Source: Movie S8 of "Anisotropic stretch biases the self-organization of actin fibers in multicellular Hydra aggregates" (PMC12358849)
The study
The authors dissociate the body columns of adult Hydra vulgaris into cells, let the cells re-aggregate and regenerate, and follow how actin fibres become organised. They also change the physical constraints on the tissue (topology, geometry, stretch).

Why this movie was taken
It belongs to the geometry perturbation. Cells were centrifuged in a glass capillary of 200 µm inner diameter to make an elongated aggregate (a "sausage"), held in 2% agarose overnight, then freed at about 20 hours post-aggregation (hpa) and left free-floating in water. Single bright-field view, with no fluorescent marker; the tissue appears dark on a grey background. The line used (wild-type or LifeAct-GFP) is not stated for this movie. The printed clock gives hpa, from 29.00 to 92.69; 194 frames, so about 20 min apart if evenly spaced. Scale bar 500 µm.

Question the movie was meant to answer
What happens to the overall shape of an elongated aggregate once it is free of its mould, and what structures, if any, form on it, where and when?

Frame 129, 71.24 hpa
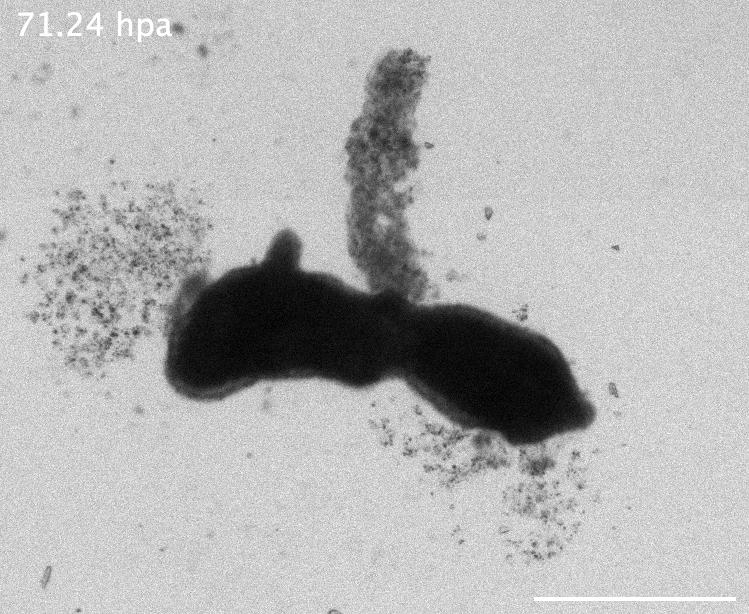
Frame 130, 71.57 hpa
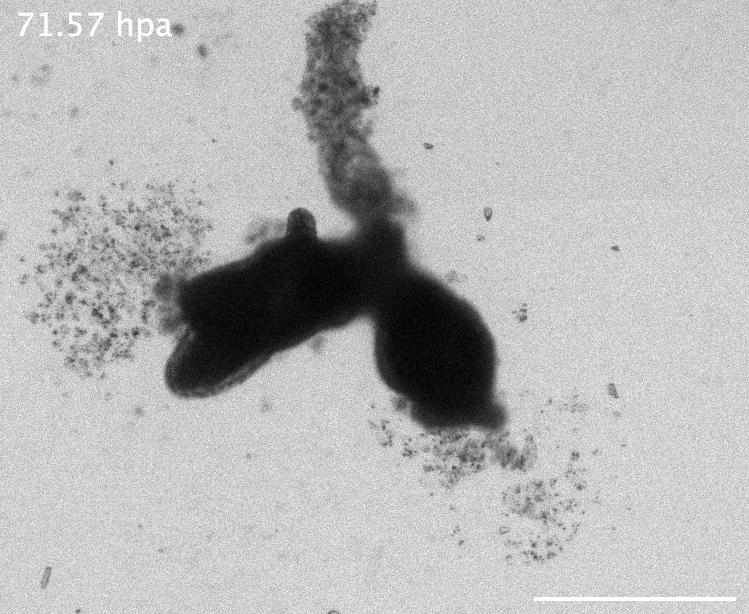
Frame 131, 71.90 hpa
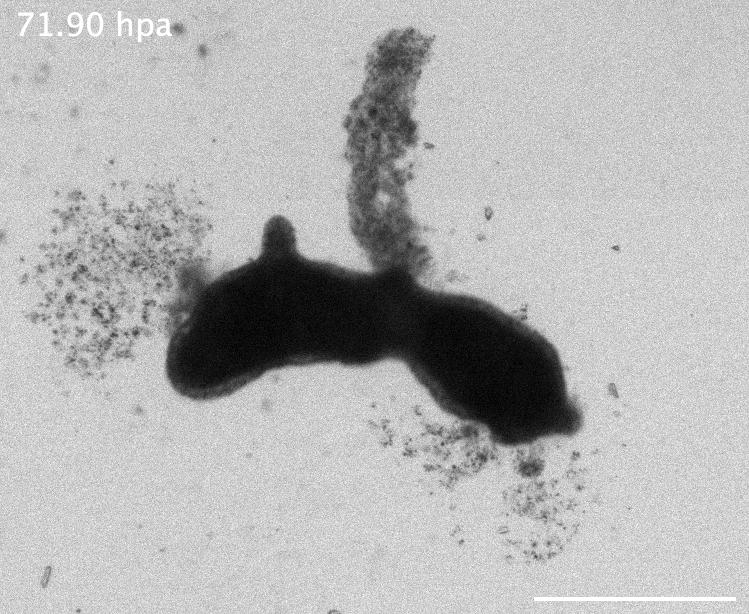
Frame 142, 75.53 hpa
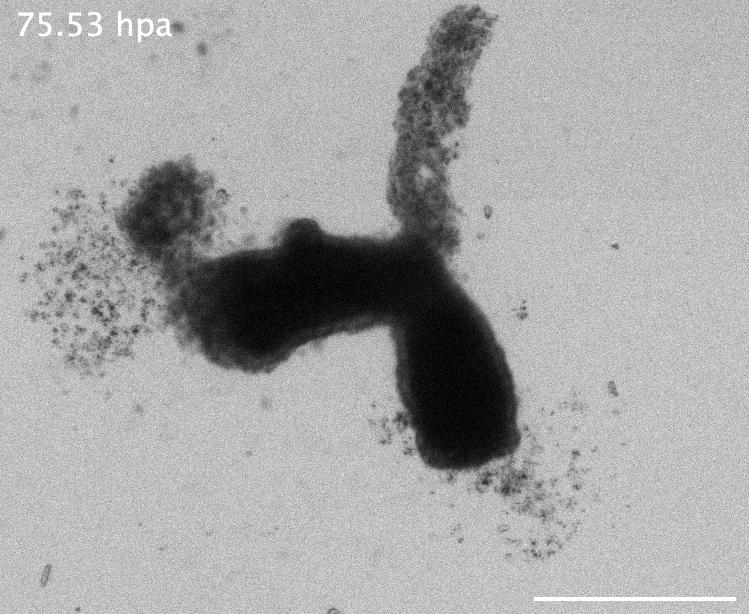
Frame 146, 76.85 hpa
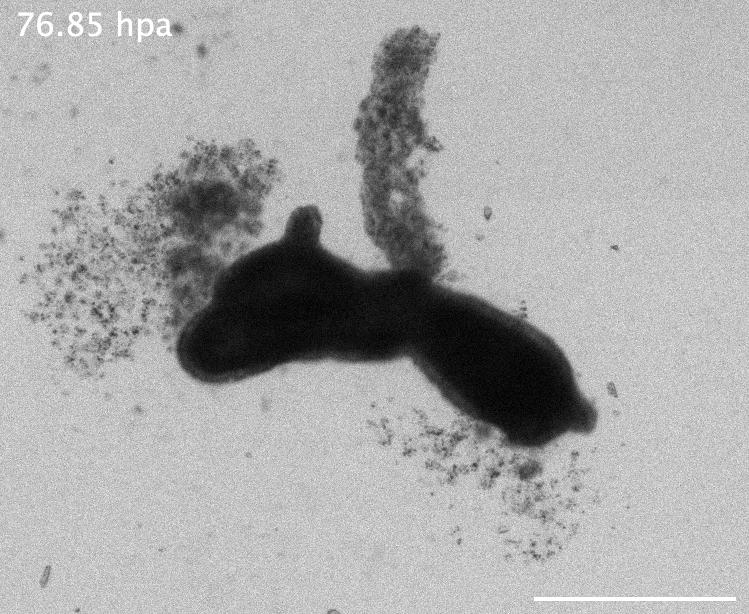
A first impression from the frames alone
Two distant buds retract together in some contractions but not in ordinary folds. Frames: the side bud becomes a low bump and the nub a corner together at 68.27, 75.53, 79.16 and 88.40 hpa, then both recover. Both stay recognisable in folds such as 77.84. Inference: there may be two kinds of movement, a local hinge bend and a body-wide contraction crossing the neck, which would imply conduction between territories with separate buds. Known: adult contraction bursts need nerve cells, and gap junctions spread the contraction (PMC3882753). Tilt contributes to the apparent shortening.

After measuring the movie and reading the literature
Two distant bumps shrink together, cause unresolved
In 5 of 70 snapshots of one sausage-shaped Hydra aggregate, two distant bumps look shorter at the same time more often than chance would give, but in 4 of the 5 the body had also moved out of focus, so contraction and tilting cannot be told apart.

Not run, because one bright-field view every 20 minutes cannot do it: 3D imaging, calcium imaging of both arms, and a neck cut. Without them neither contraction nor conduction is shown.

What is seen is narrower. Scoring every frame from 117 to 186 without the reader's list, bud and nub are both low in 5 of 70 frames: the four named and 80.81 hpa. The bud is low in 10 and the nub in 6, so coincidence exceeds chance (P 0.0001; circular shift 1/70). Weaker scorings gave P from 0.007 to 0.24, and frames are not independent, but the joint dip is real for this one aggregate.

The contrast with ordinary folds does not hold. Three of the four named frames are folds, with the same interarm angle as the contrast frame at 77.84 hpa. Among 15 folds, 8 keep both bumps, 3 lose both and 4 lose only one. The right arm is no shorter in three of the four named frames than at folds 71.57 and 80.48 hpa. Losing both bumps is one outcome among folds, not a separate class.

Out-of-plane movement accompanies the dips. The attached plume blurs at 68.27 and 88.40 hpa and the left arm's edge blurs at 75.53, 79.16 and 88.40, while static debris stays sharp. Four of five joint dips are among the 12 defocused frames. At 89.06 and 90.05 hpa the bud has no profile yet is visible end-on in focus, beside a long neck protrusion, so a lost profile need not be retraction. Against a pure tilt reading, 7 of the 12 defocused frames lose no bump, focus does not predict bud height overall (rho 0.00 and 0.19), and bud height follows projected arm length (rho 0.53), which both contraction and foreshortening predict; nub height does not follow it. The dip at 80.81 hpa has no focus change but a short arm.

Contraction in such tissue is ordinary. Movie S1 has one clear event at 73.5 hpa, with body height and lower tentacle span both reduced, and Movie S6 a partial one by eye. Adults contract as a whole through coupled epithelium (PMC3882753; PMC7452734), and regenerating fragments contract globally (PMC11925399). The source paper's text passages, Fig. 3, S4 and S5 do not treat it in this movie.

I infer spontaneous contraction mixed with swinging of the loose body, about 70%. Two movement classes and conduction across the neck remain untested.

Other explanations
A. Reader's two discrete classes, local hinge and body-wide contraction crossing the neck: about 13%. For: joint dips exceed chance; 8 of 15 folds keep both bumps. Against: 3 of 4 named frames are folds; 4 of 15 folds lose one bump only; arm length gives no separation in 3 of 4.
B. Tilt or roll alone: about 13%. For: 4 of 5 joint dips are defocused, and roll hid the bud at 183 and 186. Against: 158 is not defocused, 181 also loses area and arm length, and 7 of 12 defocused frames keep both bumps.
C. Independent retractions coinciding: about 3%. For: decoupled dips; weaker scorings gave P up to 0.24. Against: 5 joint of 10 and 6.
D. Stage focus, splice or segmentation artefact: about 1%. Static debris stays sharp, clock continuous, dips visible by eye.

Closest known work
Nearest in setting: PMC11925399 (opened, passages): regenerating fragments undergo recurrent contractions, with global contraction and local stretching scored. Same: transient contraction in regenerating Hydra tissue. Differs: fragments, not an elongated aggregate with distant bumps.
Nearest in mechanism: PMC3882753 (opened, passages): adult polyps contract spontaneously 7-10 times per hour; nerve-free polyps do not, but contract in a coordinated way when pinched; heptanol stops that. Differs: adults. The reader's 'contraction bursts need nerve cells' holds for spontaneous bursts.
PMC7452734 (opened, passages): synchronous muscle calcium at each contraction, adults. PMC8324302 (opened, passages): hypostome or peduncle needed to coordinate spontaneous contraction, resected adults.
Left as new: only a chance-exceeding joint dip of two bumps across a neck in one aggregate, cause untested.

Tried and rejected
First draft called the coupling weak from a running-median scoring (P 0.075); a reference less affected by the dips gave 5 joint frames, so that statement is withdrawn. Arm length, area and angle did not separate the named frames from folds. Focus as a general predictor of bud height failed (rho 0.00, 0.19). Two scripts gave no output. First Movie S1 segmentation unusable; the replacement has bad frames and left-right lower tentacle rho -0.06, though height-span rho 0.39 and waist-span -0.42. No paper on contraction coordination in multi-headed or grafted Hydra was found in the searches.

